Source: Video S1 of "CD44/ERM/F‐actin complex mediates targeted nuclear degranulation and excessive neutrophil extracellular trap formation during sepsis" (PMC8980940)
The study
The authors purify neutrophils from human blood with magnetic beads, stimulate them with PMA (a chemical activator commonly used to induce neutrophil extracellular traps), and study granules, the actin cytoskeleton and the nucleus.

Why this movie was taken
It is part of the live description of PMA-stimulated neutrophils; other movies show unstimulated cells and cells pretreated with an actin inhibitor. Nuclei are labelled with DAPI (blue), F-actin in red and the cell membrane in green; the grey background looks like transmitted light. Single panel. Live cells were kept at 37°C and 5% CO2 on a confocal microscope. Movie S1 is stated as one picture every 20 s for 30 min, and Movies S2-4 as 90 min of continuous filming; the frame count does not settle which applies. No clock or scale bar is visible in the frames supplied.

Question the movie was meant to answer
After PMA, do the nucleus, F-actin and cell membrane change, and if so how and when?

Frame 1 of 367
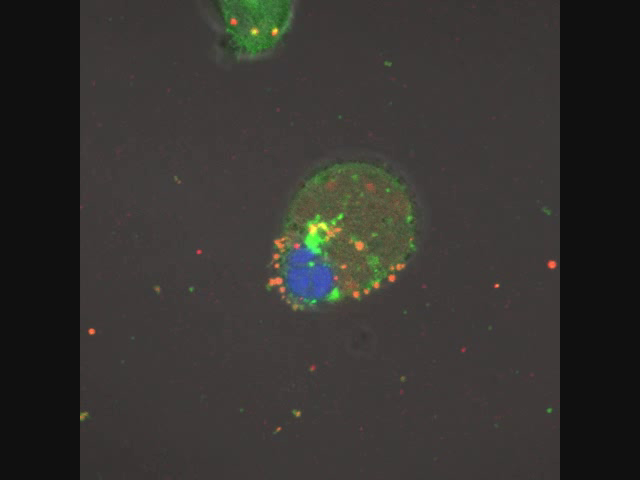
A human neutrophil normally crawls by pushing actin-rich protrusions forward and contracting at the rear, and its segmented nucleus bends easily as it squeezes through tissue. PMA bypasses surface receptors and activates protein kinase C directly. In other work this drives the NADPH oxidase, granule protease release, actin disassembly and chromatin decondensation, and can end in membrane rupture and extracellular traps. The movie tests whether and in what order nucleus, F-actin and membrane change.

The central cell is still structurally intact: its DAPI-stained chromatin remains in compact, closely packed lobes with clear borders, and the membrane label outlines a continuous, smooth edge. The cell is asymmetric, with the nucleus pushed against one pole and a broad, rounded cytoplasm opposite, so it is probably spread or polarised. F-actin label gathers in puncta along the margin around the nucleus and the adjoining edge rather than in an even cortex; these may be adhesion or retraction sites, though similar specks off the cell mean some could be probe aggregates. Membrane label also fills a bright cluster beside the nucleus, partly overlapping F-actin label, probably internalised membrane in endosomes. This cell may therefore already be activated, but one frame cannot show when PMA arrived. The neighbour, only partly in view, shows no nucleus.

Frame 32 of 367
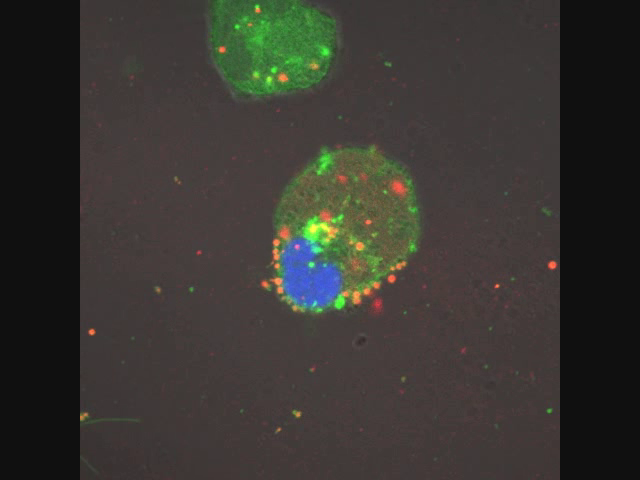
The central neutrophil is probably beginning to loosen its chromatin while its membrane still holds. The DAPI-stained area enlarges gradually and the seams between lobes fade, though a notch still separates two lobes and the nuclear border stays sharp. Early decondensation, in which histone modification and proteases weaken chromatin packing, would fit, but flattening of the nucleus as the cell spreads, or a focus shift, could contribute.

The cell also spreads modestly without crawling away. Its margin beside the nucleus advances to meet F-actin puncta that stay nearly in place, supporting the idea that these are substrate attachments. Diffuse F-actin patches grow brighter in the cytoplasm, and a membrane-label patch builds up at the margin far from the nucleus, where small bumps appear late; local ruffling or vesicle fusion is possible. There is no general loss of F-actin label yet.

The neighbour moves into view and broadens, so it remains motile. Its dim, DAPI-negative zone may be an unstained nucleus, suggesting that dye uptake differs between the cells.

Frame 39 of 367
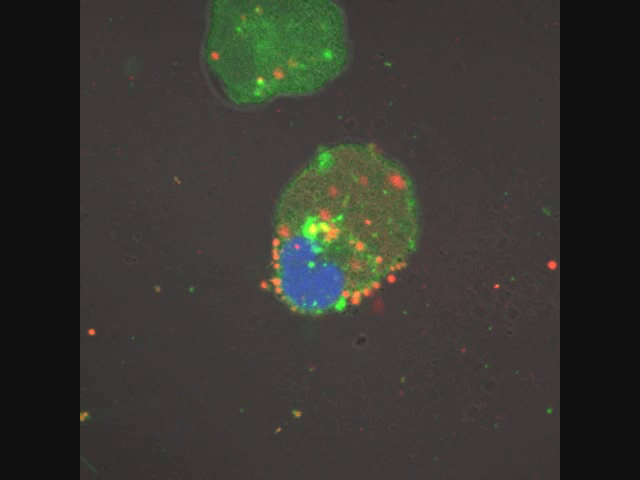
The central neutrophil's nucleus keeps enlarging slowly, its DAPI area growing by less than a tenth, while the cell around it stays intact. The seams inside the DAPI-stained mass are faint, but the notch facing the cytoplasm remains as deep as before, so lobulation is not yet lost. DAPI pales sharply in this step while F-actin and membrane labels hardly change. So small an increase in area cannot dilute the DNA that much, and the neighbour's transmitted-light outline changes too, so a focus shift is likelier than a burst of decondensation. Chromatin is still confined to the nucleus, with no DAPI in the cytoplasm.

F-actin puncta beside the nucleus barely move and the membrane outline holds, so nuclear enlargement is under way here without any obvious new cortical breakdown. The membrane-label patch at the far margin rounds up, perhaps as a ruffle folding in or vesicles fusing.

The neighbour pushes out a lobe with a thin, label-poor rim, probably a lamella, and its puncta shift, so it can still remodel its cytoskeleton. All these changes arrive in a single step after near-identical images, so their true speed cannot be judged.

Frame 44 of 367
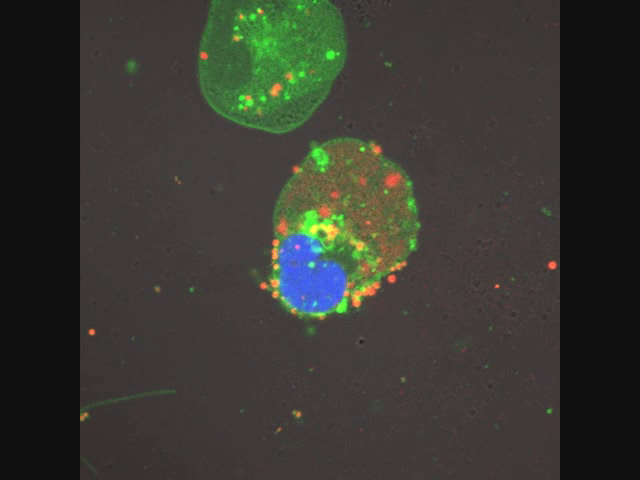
The central neutrophil's nucleus makes its largest single enlargement so far, with the envelope apparently closed: the DAPI area grows by more than a quarter in one new picture, the notch between the two lobes becomes shallower, and no DAPI enters the cytoplasm. Part of this may be optical, because all labels brighten and sharpen together, DAPI most of all, so the focal plane probably moved to a wider section of the nucleus.

The membrane-label cluster beside the nucleus now resolves into vesicles, some ring-shaped around dark centres, which supports internalised membrane in endosomes or small vacuoles. F-actin puncta beside the nucleus move outward only very slightly, and two become distinct at the far margin, so there is no sign of actin loss; focus may have revealed them.

The neighbour advances its smooth, rounded front toward the central cell, led by a vesicle-poor zone that is probably a lamella. Its nucleus-like zone, now sharply outlined, remains DAPI-negative and free of F-actin label. A thin membrane-labelled strand away from both cells becomes longer and clearer, perhaps a tether from a cell out of view; without DAPI, it is not evidence of a trap.

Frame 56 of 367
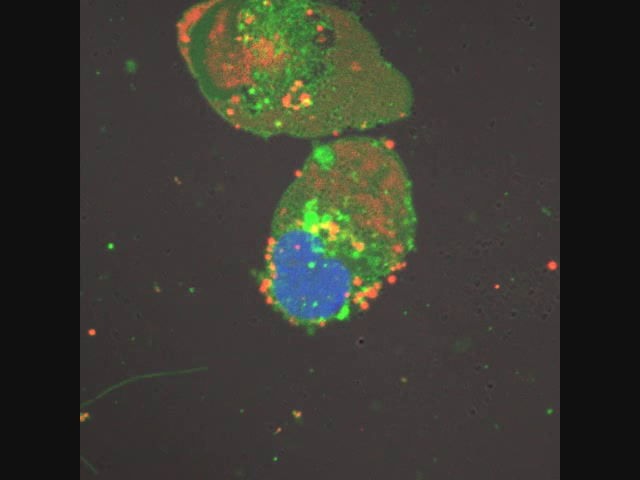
The central neutrophil's nucleus is now clearly expanding, which strengthens the case for chromatin decondensation inside a closed envelope. The DAPI area grows by more than a quarter, in both directions, with the notch still visible. DAPI pales at the last step by more than the small gain in area in that step could dilute it, so focus or bleaching must contribute; the growing outline is the better evidence. No DAPI enters the cytoplasm.

Its F-actin is reorganising rather than disappearing: compact cytoplasmic patches disperse, then broader ones form. The puncta beside the nucleus shift outward with the margin, so my reading of them as fixed substrate attachments is weakened; they may ride on the membrane.

The neighbour changes most, extending a smooth, vesicle-poor lobe sideways, probably a lamella, until it nearly touches the central cell. F-actin label now fills the place of its DAPI-negative, nucleus-like zone almost outline for outline. If that zone is an unstained nucleus, the label has collected in it or over it; otherwise the zone was vesicle-free cytoplasm in which actin assembles. Outside it, an actin-poor, DAPI-negative crescent separates it from a strip of F-actin label at the cell edge. Dark vacuoles and a ring of F-actin puncta appear, suggesting active membrane uptake or vesicle fusion.

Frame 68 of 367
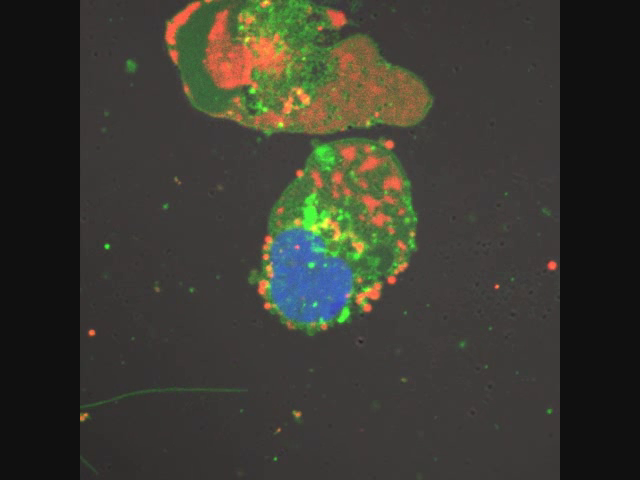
The central neutrophil is concentrating its F-actin into discrete cytoplasmic clumps while its membrane stays closed. Diffuse label becomes bright, sharply bounded islands opposite the nucleus, and the cytoplasm between them loses F-actin signal. Specks off the cell do not brighten, so a general gain change is unlikely. Local assembly or contraction into actin foci near the substrate would fit, though probe accumulation or focus could contribute. This is redistribution, not yet the actin loss described in other work on trap formation.

The nucleus keeps expanding at the brisk pace of the previous interval, gaining roughly another seventh in DAPI area, with its notch and sharp border intact. Decondensation, if that is the cause, therefore proceeds while actin is clumping, and is still contained.

The neighbour elongates at both ends without touching the central cell, and its flank indents behind the extending lobe. F-actin rises most along the opposite edge and in the body that replaced the nucleus-like zone, and more weakly inside the lobe; the crescent between edge and body stays actin-poor. With no F-actin-rich leading edge, the lobe may be a pressure-driven, bleb-like protrusion rather than the lamella I proposed.

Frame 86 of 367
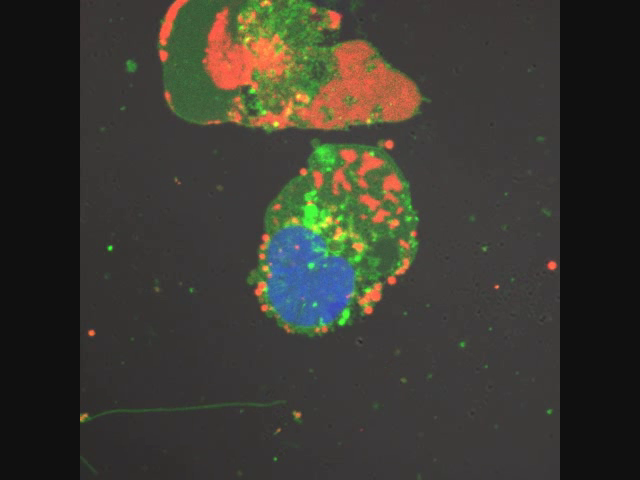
The neighbouring neutrophil is sorting its cytoplasm into actin-rich and actin-poor territories. F-actin label rises strongly throughout its lobe, which narrows to a tip and then pulls back slightly. This weakens my bleb-like reading of that lobe and fits new actin assembly or contraction there. At the opposite end, the smooth, actin-poor crescent bulges outward, first with a notch in its outline and then as one rounded front, while F-actin at its lower edge thins to a few patches. The F-actin-filled body beside it brightens but keeps its place and size, so the bulge grows as a separate territory at the margin. A bleb or cytoplasm-filled protrusion, driven by internal pressure, is the likeliest reading.

The central cell changes less. Its F-actin islands become brighter and more sharply bounded, continuing local clumping, and a smooth round zone beside the nucleus clears, perhaps a growing vacuole. The nucleus enlarges by about a seventh, somewhat more slowly than in the previous interval, with a closed border and a persistent notch, so chromatin remains contained.

The membrane-labelled strand away from both cells curls and straightens, showing that it is flexible; it still lacks DAPI.

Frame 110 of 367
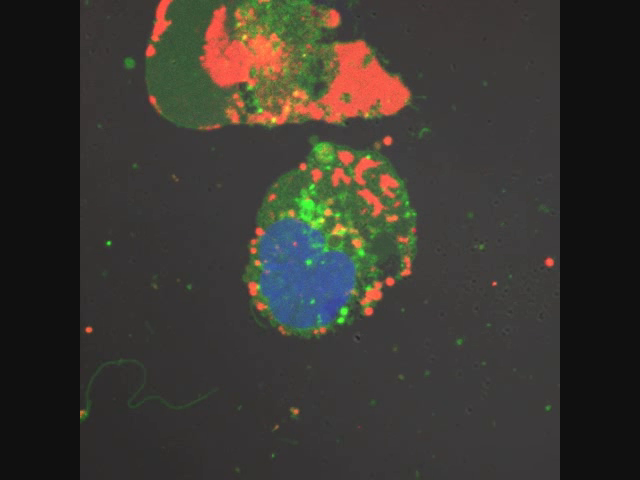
The central neutrophil's nucleus keeps expanding at a steady rate: the DAPI area widens in every direction, by roughly a fifth over this interval, with the notch still present. DAPI brightens and then pales at the last two steps while the area changes much less, so these flickers are probably focus; the growing outline, not the paling, supports decondensation within a closed envelope, and flattening could add to it. No DAPI enters the cytoplasm. The margin and its F-actin puncta shift outward with the nucleus, again as if carried on the membrane. F-actin islands shrink or merge into fewer, curved clumps, so clumping continues without wholesale loss. The far-margin membrane patch becomes a rim-bounded sphere with speckled contents, supporting a large vesicle over a ruffle.

The neighbour's lobe fills almost evenly with F-actin label as its tip retracts and its upper edge hollows, while the actin-poor bulge opposite advances. Contraction of the actin-rich end probably drives cytoplasm into that bleb-like front.

The flexible strand stays anchored to a labelled particle while its free end coils.

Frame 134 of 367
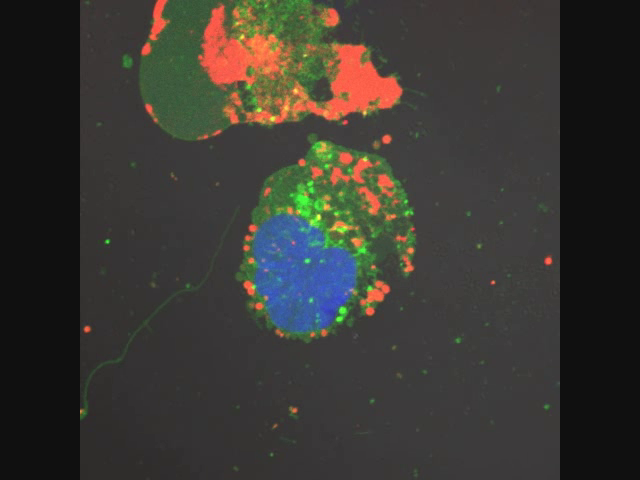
The central neutrophil's nucleus keeps swelling at about the same rate as before, by roughly a sixth over this interval, and it remains contained: the DAPI area advances on most sides, most clearly toward the nearby margin and least against the vesicle-rich cytoplasm. The notch persists, and no DAPI enters the cytoplasm. Its chromatin looks streakier at the last step, but DAPI brightens then too, so focus may explain this. Small, smooth membrane bumps become clearer beside the nucleus, outside F-actin puncta that again shift outward. These are probably blebs where the cortex holds the membrane weakly. F-actin islands shrink a little and fragment, so clumping now gives way to some local loss, and the far-margin sphere loses its distinct rim, perhaps by flattening or fusing.

The neighbour's actin-poor front advances while its actin-rich tip retracts and its edge becomes ragged. Thin membrane fibres remain beyond the tip, probably retraction fibres still attached to the substrate. A dark vacuole enlarges at the lobe's base.

The tethered strand uncoils toward the central cell, still DAPI-negative.

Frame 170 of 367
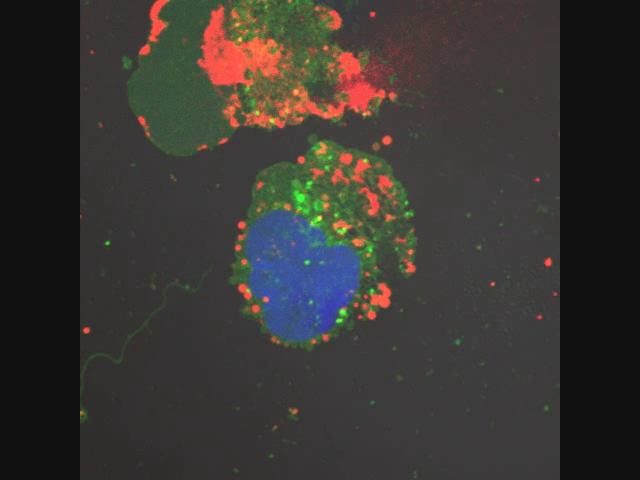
The neighbouring neutrophil has ruptured locally. Its actin-label-filled lobe first shrinks by about a quarter as the tip narrows and the base hollows, then abruptly breaks open in the last picture. A diffuse, speckled plume of F-actin label spreads outward through a gap in the lobe, while the lobe splits into two bright masses that still hold most of the label. The plume lacks DAPI, so this is release of contents, not visible trap formation. Material that disperses this readily is probably soluble probe, actin monomers or short fragments, so my account of the lobe as newly assembled, contracting F-actin is weakened. The remaining cell keeps its label patches and its smooth opposite bulge keeps advancing, so the lobe was probably partly sealed off from the rest of the cytoplasm.

The central cell remains closed. Its nucleus expands by about a fifth, mainly toward the nearby margin, carrying F-actin puncta outward, with a sharp border, persistent notch and more even DAPI, consistent with continuing contained decondensation. Its F-actin islands thin only slightly.

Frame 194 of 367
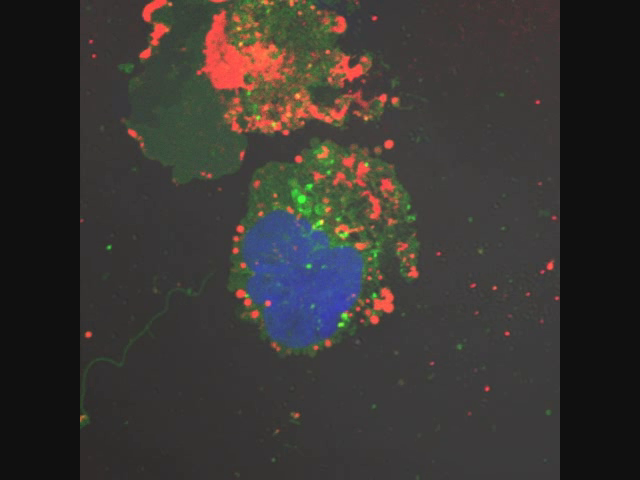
The neighbouring neutrophil is losing integrity at a second site. Its smooth, actin-poor bulge keeps a rounded front at first. Late in the interval membrane label drops out near the upper edge, leaving only a faint layer there; the gap widens, and the remaining sheet creeps toward the central cell with a ragged outline. Membrane without cortical actin behind it probably tore, although part of it lifting out of focus is possible. This weakens my idea that sealing off protected the rest of the cell, or shows that any protection was temporary. The ruptured lobe loses much of its remaining actin label in one step early on, leaving a faint star-shaped remnant between a few bright clumps as the plume fades, consistent with soluble contents diffusing away. More actin-labelled specks appear beyond it, probably settling debris. No distinct DAPI structure emerges. An extremely faint DAPI-range signal, just above background, lies over the bulge; it could be a trace of dispersed DNA or nonspecific dye, so trap release is still not shown.

The central cell stays closed. Its nucleus expands slightly outward with its notch and border intact, so decondensing chromatin remains contained, while its F-actin islands change little.

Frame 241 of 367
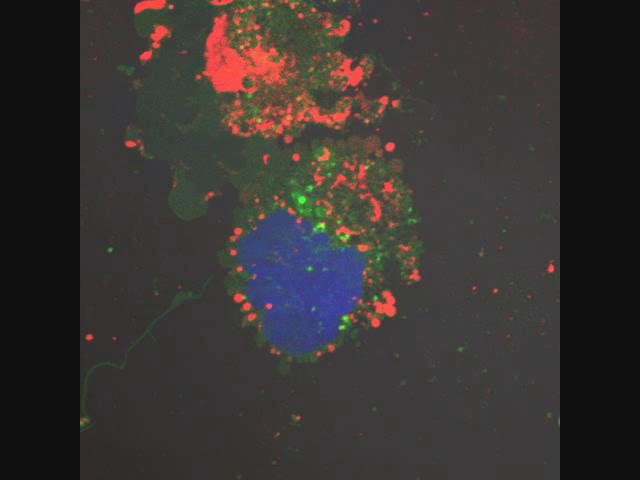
The neighbour's sheet has now reached the central neutrophil, and both cells are losing a continuous, cortex-supported edge. The sheet meets the central cell early in the interval. Within a few frames the boundary between them disappears into one faint membrane-labelled area, which could be overlap, adhesion or fusion; the image cannot separate these. The sheet then thins and becomes patchy, except for a smooth round pocket that bulges from its lower edge, probably a bleb still holding pressure while the membrane around it fails.

The central cell blebs more: rounded swellings line its margin, and those facing the neighbour enlarge and carry dim actin label, suggesting that soluble or fragmented actin enters them where the cortex has weakened. Its cytoplasmic F-actin islands become thinner and more broken, supporting gradual disassembly. I can no longer confirm a closed membrane at the contact site.

The nucleus still expands slightly toward the nearby margin, with a sharp border and a shallow notch; no DAPI escapes, so actin and membrane changes precede any chromatin release.

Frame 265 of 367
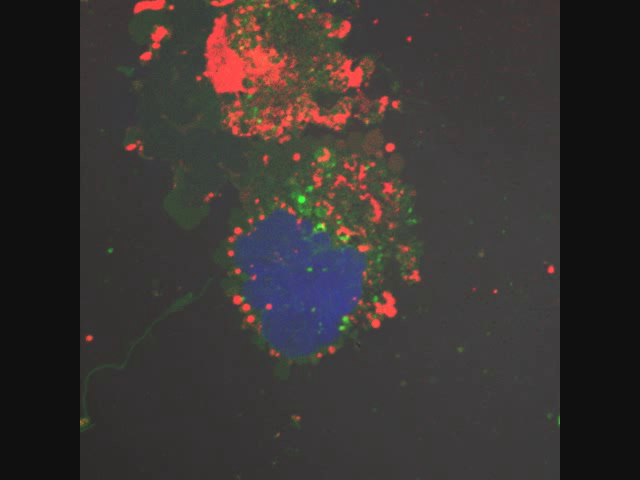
The neighbouring neutrophil's failing membrane is losing its last sign of internal pressure. The pocket on its lower edge stays round for most of the interval, then slackens into a wider, angular outline while the sheet above it remains faint and patchy. A sealed bleb under pressure should stay round, so this pocket has probably leaked or settled onto the substrate.

Some of the central cell's blebs become less distinct late on and their outlines merge, perhaps through flattening or fusion. Free specks fade at the same time, however, so a focus shift could explain part of this. Its F-actin islands hold their shape and position, so the disassembly I described has paused or become very slow.

The nucleus gains only a sliver toward the nearby margin, where the F-actin puncta again shift slightly outward. The notch and sharp border persist and no DAPI leaves the nucleus: decondensing chromatin still appears confined even though the surrounding cortex is weakened.

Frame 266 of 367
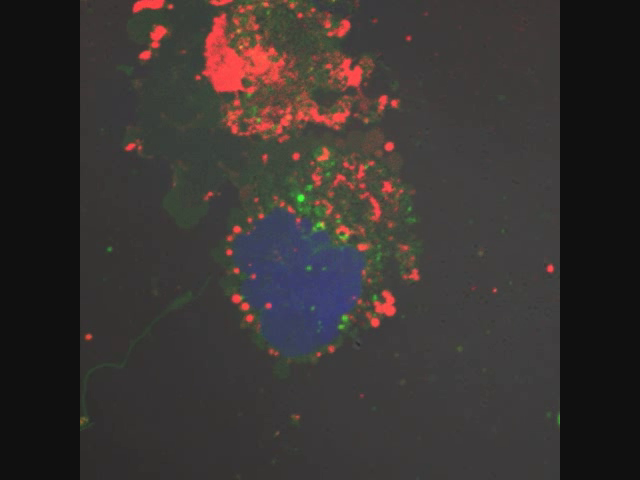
Neither neutrophil visibly changes state in this single step. The central cell's F-actin puncta move slightly, but so do specks lying free of both cells, and in the same direction, so this is drift of the field and not spreading. The DAPI-stained nucleus keeps its size, notch and sharp border. Its paler look comes with weaker membrane label and sharper transmitted-light detail, so a focus change is likelier than sudden chromatin loosening, and no DAPI leaves it. The F-actin islands and the ring-shaped vesicles beside the nucleus also persist, so neither actin disassembly nor chromatin release occurs abruptly here.

The neighbour's membrane pocket keeps the wider, angular outline it has just taken, with a dimmer interior. The slackened shape is therefore not a one-picture artefact, which supports the idea that the pocket has leaked or settled onto the substrate. The small outward shift of puncta I noted at frame 265 could be partly drift. The weakened cortex and still-contained chromatin continue to coexist in the central cell.

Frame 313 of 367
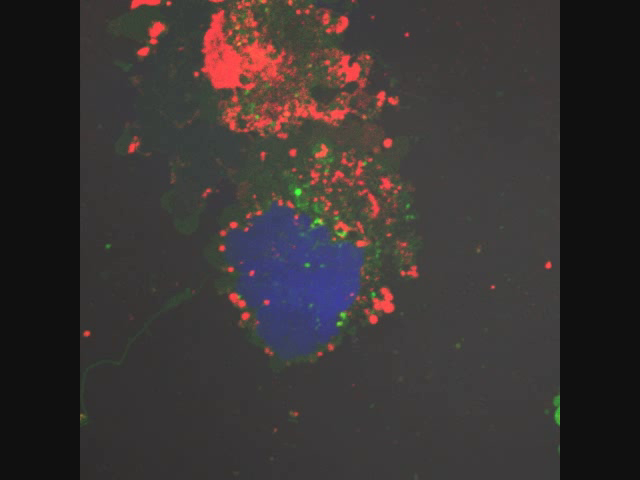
The central neutrophil is still slowly enlarging its nucleus, and the growth is one-sided. After allowing for the drift shared by free specks, the DAPI border advances by a thin margin at the upper lobe facing the open substrate. It carries several F-actin puncta outward, while the border facing the vesicle-rich cytoplasm barely moves. This net shift restores the outward motion I had put down partly to drift. Chromatin therefore probably continues to loosen within a confining border that yields most where little cytoplasm lies against it; flattening could contribute. No DAPI escapes.

The F-actin islands largely keep their positions and shapes, so nuclear expansion no longer tracks any visible actin loss.

The neighbour's sheet fades further, but membrane-labelled particles lying free of the cells fade too, so much of this is probably bleaching. The pocket does change shape: its interior empties until only a rim stays labelled, while its lower tip pushes out into a small rounded bulb. The hollowing fits local membrane loss, and the bulb suggests that part of the pocket is still closed and under slight pressure, so complete collapse is unlikely. Rounded membrane-labelled bodies gradually appear at the edge of view, perhaps blebs from another cell, but their source is hidden.

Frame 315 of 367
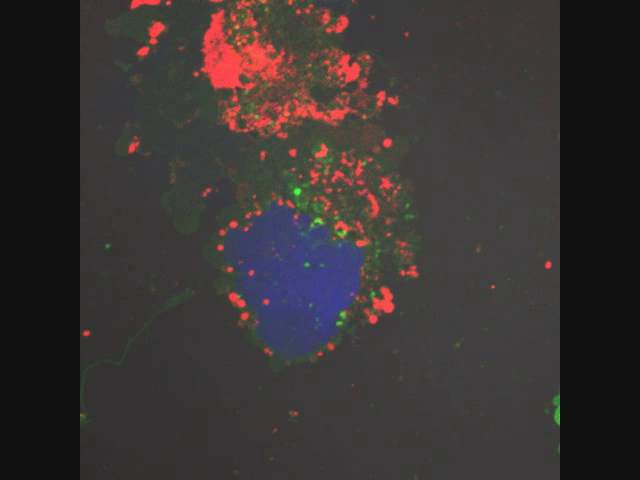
The central neutrophil holds its state over this short step: its chromatin remains swollen but contained, with no DAPI entering the weakened cytoplasm. One or two F-actin puncta beside the upper nuclear lobe move outward by slightly more than the free specks drift. This agrees with the slow, one-sided expansion I described, but it is too small to count as a new advance.

The nuclear border facing the cytoplasm stays scalloped where ring-shaped, membrane-labelled vesicles lie against it. Those vesicles, and perhaps the dense cytoplasm around them, probably limit swelling on that side, whereas the opposite side has only a thin membrane rim to push against. Overlap in depth could give the same outline.

The F-actin islands persist, and the neighbour's faint sheet and label-rich remnant keep their form. Neither cell ruptures abruptly here, so loss of cortical support has still not been followed by visible chromatin release.

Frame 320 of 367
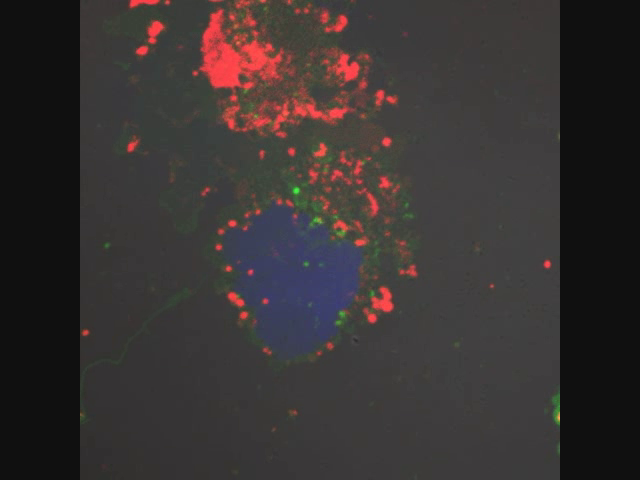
The central neutrophil does not visibly advance over this short step: its chromatin stays swollen and confined, with the DAPI border sharp, still scalloped against the ring-shaped vesicles, and no DAPI in the cytoplasm. The F-actin puncta beside the upper lobe move about as far as the free specks, so this is drift and the nucleus shows no further one-sided expansion. DAPI pales, but faint membrane and actin labels weaken as well, and transmitted-light detail sharpens beside the nucleus. A focus change is therefore more likely than a burst of chromatin loosening. The F-actin islands keep their positions, so the remaining clumps are stable on this timescale.

The neighbour's pocket and sheet become harder to see, probably for the same reason, which is not good evidence of further collapse. At the edge of view, the membrane-labelled body now overlaps F-actin label. That favours a cell or cell fragment over empty membrane, though most of it is hidden.

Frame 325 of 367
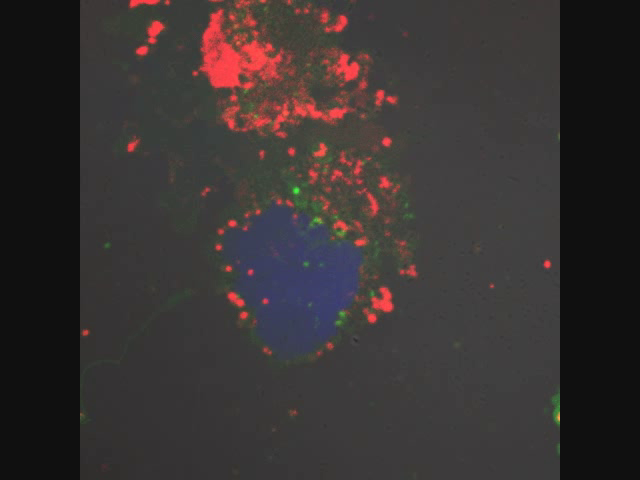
Nothing new can be learned about either neutrophil's pace here, because the movie goes on showing the same picture of the cells through almost the whole interval. The unchanged positions of the central cell's F-actin puncta and islands, the neighbour's bright remnant and the free specks therefore do not show that these structures are stable. What can be read is the state already reached: the central chromatin is swollen and contained, with a sharp DAPI border still scalloped against the ring-shaped vesicles and no DAPI in the cytoplasm.

The pocket outline and the tethered strand nearly vanish in the last frame, but only the faintest signals fade while bright structures stay sharp and unmoved. Loss of weak detail in the image is therefore likelier than membrane collapse or strand detachment. It is a separate effect from the dimming at frame 320, for which a focus change remains plausible.

